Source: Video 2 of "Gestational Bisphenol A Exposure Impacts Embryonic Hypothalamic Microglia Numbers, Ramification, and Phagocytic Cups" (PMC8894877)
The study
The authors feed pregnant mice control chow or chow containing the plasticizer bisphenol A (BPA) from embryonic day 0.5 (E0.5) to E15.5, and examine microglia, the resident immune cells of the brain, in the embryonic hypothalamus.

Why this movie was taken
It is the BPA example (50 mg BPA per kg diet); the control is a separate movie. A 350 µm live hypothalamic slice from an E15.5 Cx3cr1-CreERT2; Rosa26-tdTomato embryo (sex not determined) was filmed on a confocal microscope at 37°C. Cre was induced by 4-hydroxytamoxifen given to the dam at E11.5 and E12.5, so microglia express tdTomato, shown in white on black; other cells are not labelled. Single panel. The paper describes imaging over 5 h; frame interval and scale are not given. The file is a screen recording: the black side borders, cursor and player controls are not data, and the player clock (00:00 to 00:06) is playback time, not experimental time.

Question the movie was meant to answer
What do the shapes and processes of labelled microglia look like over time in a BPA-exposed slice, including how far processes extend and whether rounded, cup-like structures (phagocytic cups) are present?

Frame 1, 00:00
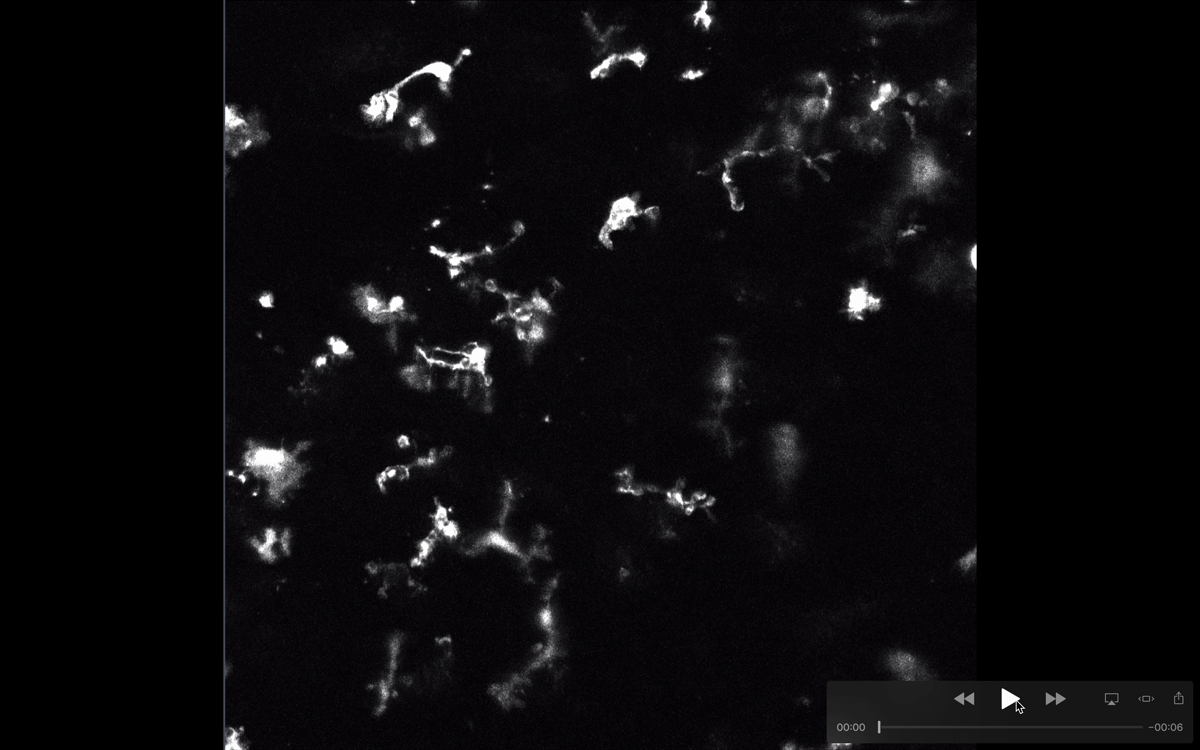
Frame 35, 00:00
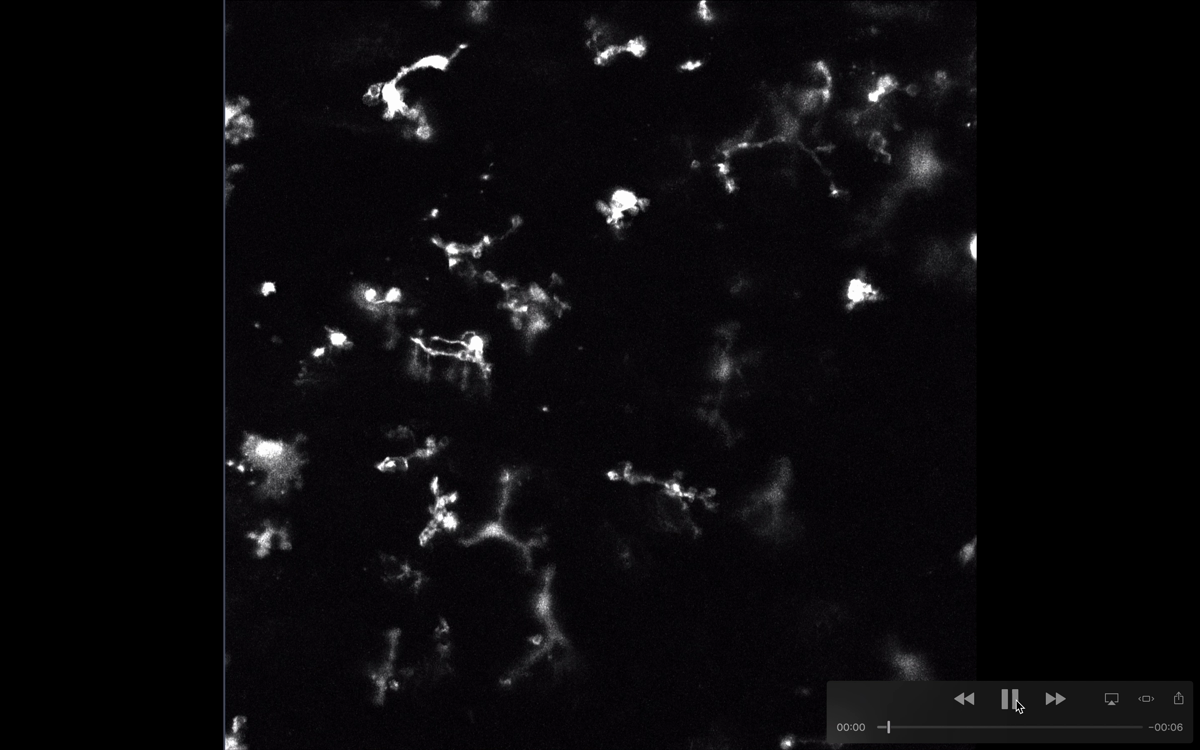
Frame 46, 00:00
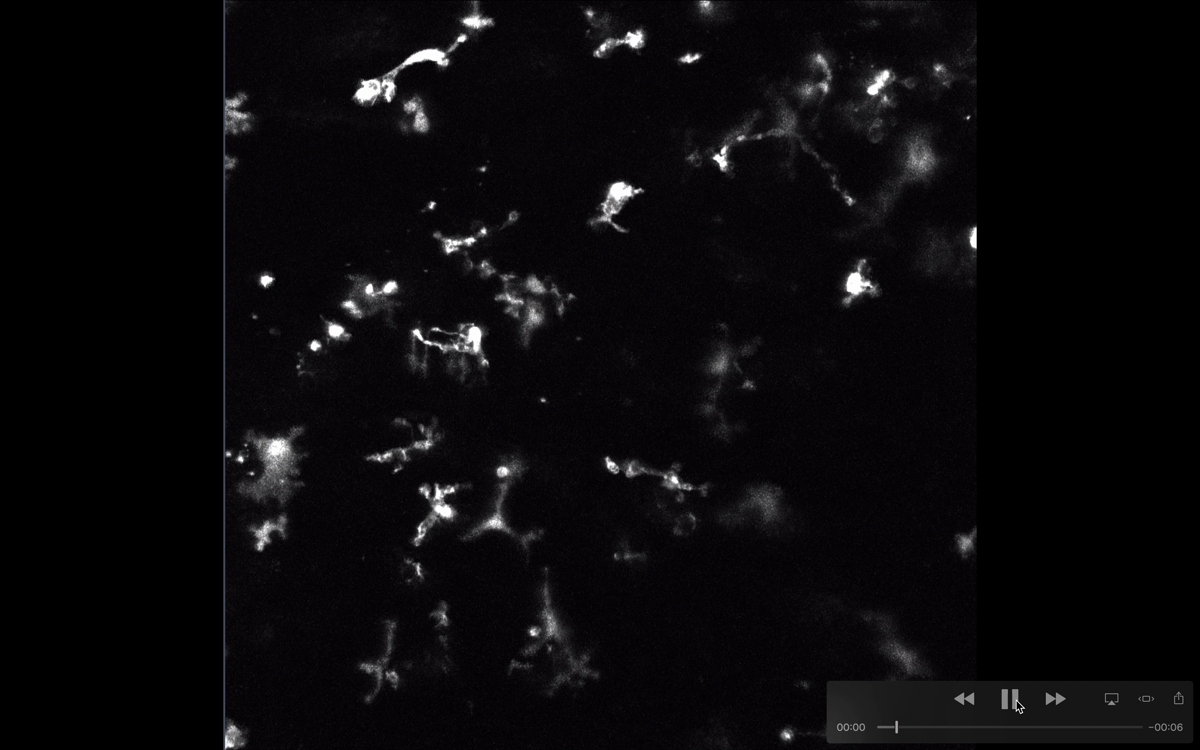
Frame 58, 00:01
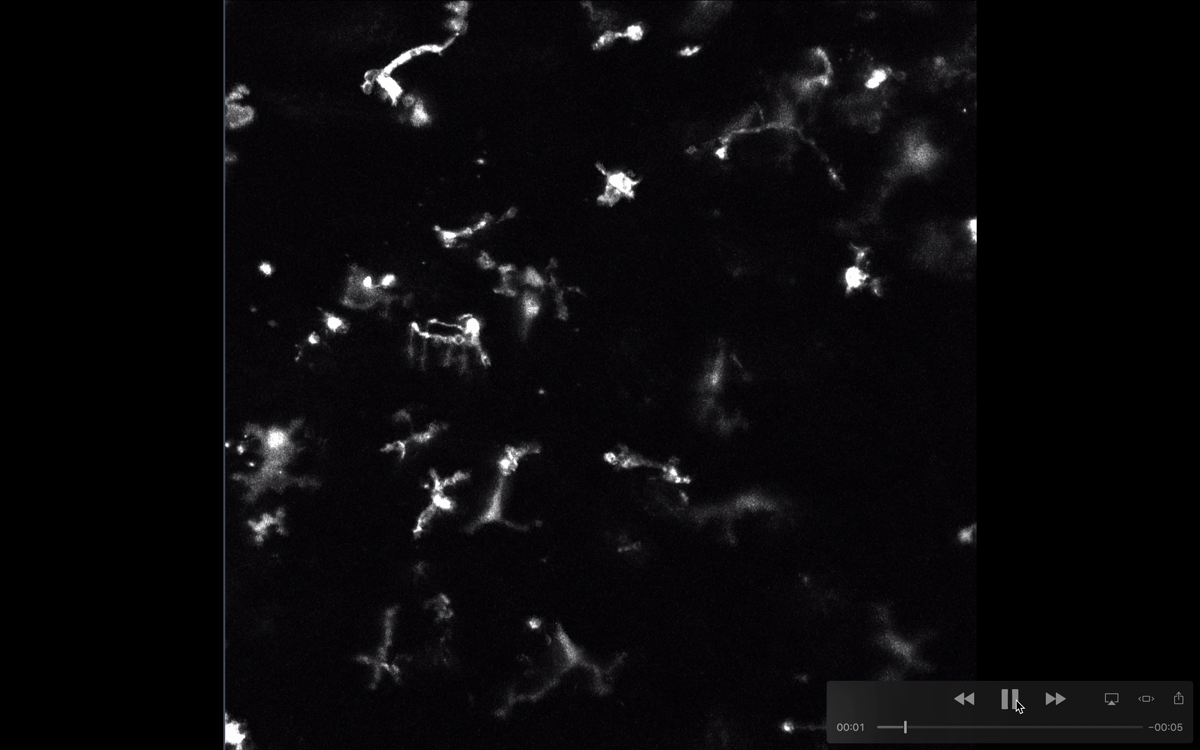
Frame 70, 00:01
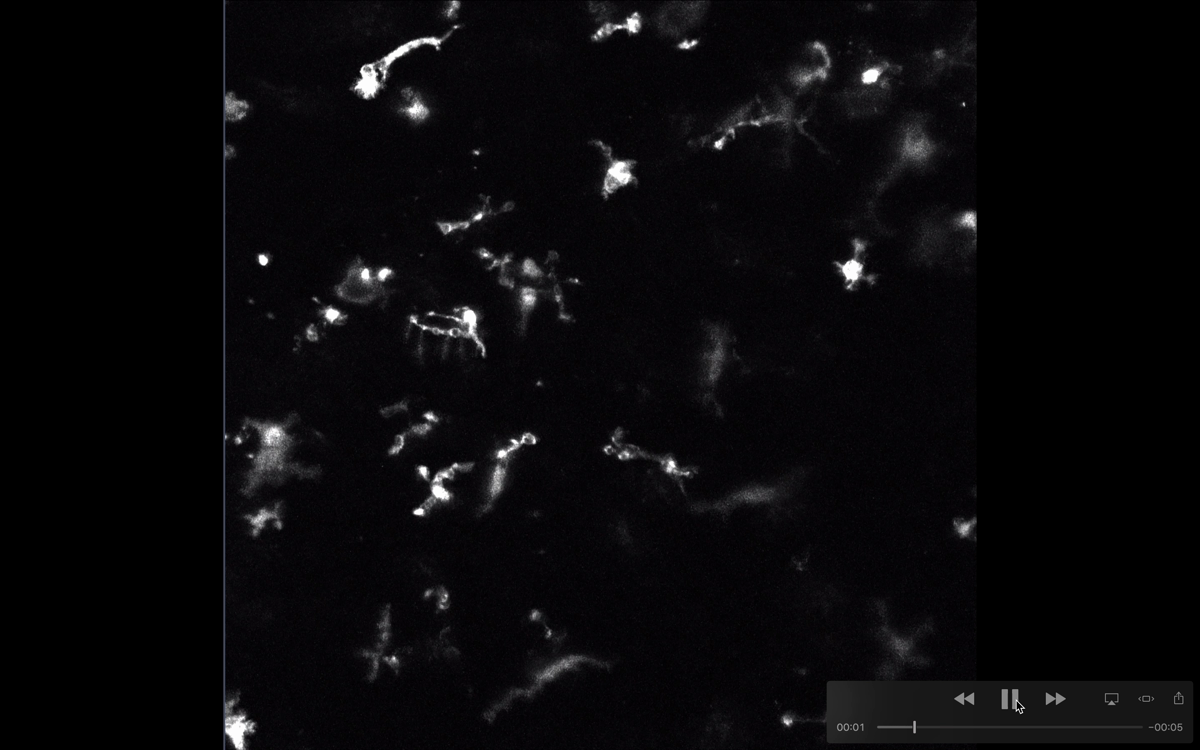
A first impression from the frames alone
A comb of parallel strands, and a polarity reversal that keeps the same axis. Seen: fine strands drop nearly straight and parallel from this cell's crosswise process, as hazy teeth at the start and as two clear strands around frames 82-154. After the strands are lost, brightness moves to the opposite side as a hazy column. By about frames 236-258 a thin strand again runs along nearly the same axis in both directions. The cell changes its end but not its line. Established: embryonic microglia can contact radial fibres. Inference: the tissue may offer parallel tracks (radial glia, axon bundles or vessels) that restrict protrusion to one axis. A column tilting through the focal plane is the main alternative.

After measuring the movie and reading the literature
One brain immune cell grows comb-like strands
In a slice of embryonic mouse hypothalamus, one microglial cell holds several nearly parallel strands fixed in the tissue for about 20 images, drops them, and later extends both ways in roughly the same direction, but thin processes across the field do not share that direction and nothing shows what, if anything, guides them.

What guides these strands cannot be tested here: nothing but microglia is labelled and there is no z-stack. The one available test, a shared axis for thin processes across the field, came out negative (R 0.16; 12.9% within 10 degrees of vertical against 11% by chance, n=116 detections).

What is seen concerns one cell. Beneath its crosswise process hang about four faint teeth, 8-15 um apart, in frames 1-76. Two strands remain as the process simplifies near frame 82, and the left lasts to frame 160. Relative to a debris speck, the left strand kept its sideways position within 0.7 px in 21 of 21 images, at -1.4 +/- 1.7 degrees from vertical; the second kept within 0.8 px in 20 of 21, with a looser tilt of -2.6 +/- 6.8 degrees. They are not strictly parallel: in some images they differ by 10-15 degrees. They move with the tissue, not the screen, and are too long to be drift blur.

The cell then changes. A hazy column rises above the body by frame 160, before the last strand is lost; strands are gone by 172. A fan appears below at 214-226 and a two-way column at 232-287. Its lower arm tilts -5.7 +/- 8.5 degrees, so direction is roughly kept. "The same line" is not established: the column lies 14 and 28 um from the two lasting strands, yet close to the early third and fourth teeth, and local deformation is uncertain by about 20 px. Whether it is the same cell after the jump at frames 184-196 is also not certain.

Fixed, cell-spaced strands could reflect processes threaded between cells or along fibres; I give a local constraint about 40% and radial glia specifically 15%, both inference. The main rival is depth or focus. The direction is the image's vertical, pixels and whole objects show a mild vertical excess in both movies, and halos are brighter downward on average, though most spots have no tail. Chance in one chosen cell gets 25%.

The control has no long comb by eye, only short stubs on one cell; no BPA effect can be claimed.

Figs 3 and 4 show this experiment. Fig. 4H prints this cell, teeth visible, but marks a phagocytic cup; direction is not plotted. Searches found no matching description, but a remembered paper from this laboratory on microglia and hypothalamic radial glia could not be opened. Left as new: strand stability in tissue coordinates, in one cell.

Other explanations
1. Depth, focus or view effects as the main reason for the shared direction (about 30%). For: direction equals image vertical; hazy teeth that sharpen; tall hazy objects in both movies; pixel orientation shows a vertical excess in the control at all three brightness levels (0.20-0.23 against 0.167) and in this movie among bright pixels (0.231); mean halo around bright spots in this movie is brighter downward (21.8 against 13.8 upward at 24 px). The passages read do not state whether a plane or a projection was filmed. Against: median halo is only 2.3 against 0.6, so most spots have no tail (n=344 detections); hazy pixels in this movie show no vertical excess (0.166); strands are thin and persist as the process above dims.
2. Chance branching of one active cell (about 25%). For: 1 cell, no field-wide axis, one cell chosen for its look. Against: several strands laterally fixed for 20 images.
3. Motion blur or drift streak (about 2%): drift is 4 px per step, strands are tens of px long.
4. Fixed-pattern camera or screen streak (about 1%): strands move with the speck.
Separate question: the later column belongs to another cell (about 25%). For: the body jumps between frames 184 and 196, where a time point may be missing, and changes form at 209-214. Against: it can be followed by eye at most steps; no tracking was done.

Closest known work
Nearest opened: PMC8894877, the source paper, which prints the same cell in Fig. 4H for cup counting; what is left is the stability of the strands in tissue coordinates and the later two-way column. PMC5998590 (opened at keyword passages): embryonic hypothalamic microglia, states an interest in radial glia-microglia interaction; the passages read concern activation and cell death, not parallel processes. PMC9895379 (search abstract only): radial glia and tanycytes extend long processes into hypothalamus, so candidate tracks exist. PMC10820749 (abstract only): zebrafish Muller glia-microglia contact during clearance, not parallel protrusion. From memory only, untested: a 2021 paper from this laboratory on embryonic microglia and hypothalamic radial glia; one search did not return it. It is the likeliest prior description.

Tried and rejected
First crops missed the cell; relocated in a check (checks not used for it). Global registration and a local speck disagreed by about 20 px sideways late on, so the speck was used. Optical-ghost test: not supported for most spots, though the mean downward excess remains. Field alignment tested three ways: no axis for thin processes, a mild vertical excess for pixels and whole objects in both movies, which argues against a tissue-specific track; elongated objects in the BPA movie have R 0.20-0.23 with mean about -40 degrees, not vertical. The ridge detector does find the comb. A faint control line at x about 595, about 2 grey levels or less, was not pursued. The final fine-line anisotropy test failed for memory. Not done: formal tracking of the body, a fit of the upper arm, a count of all cells as a denominator, a per-cell random-orientation model.

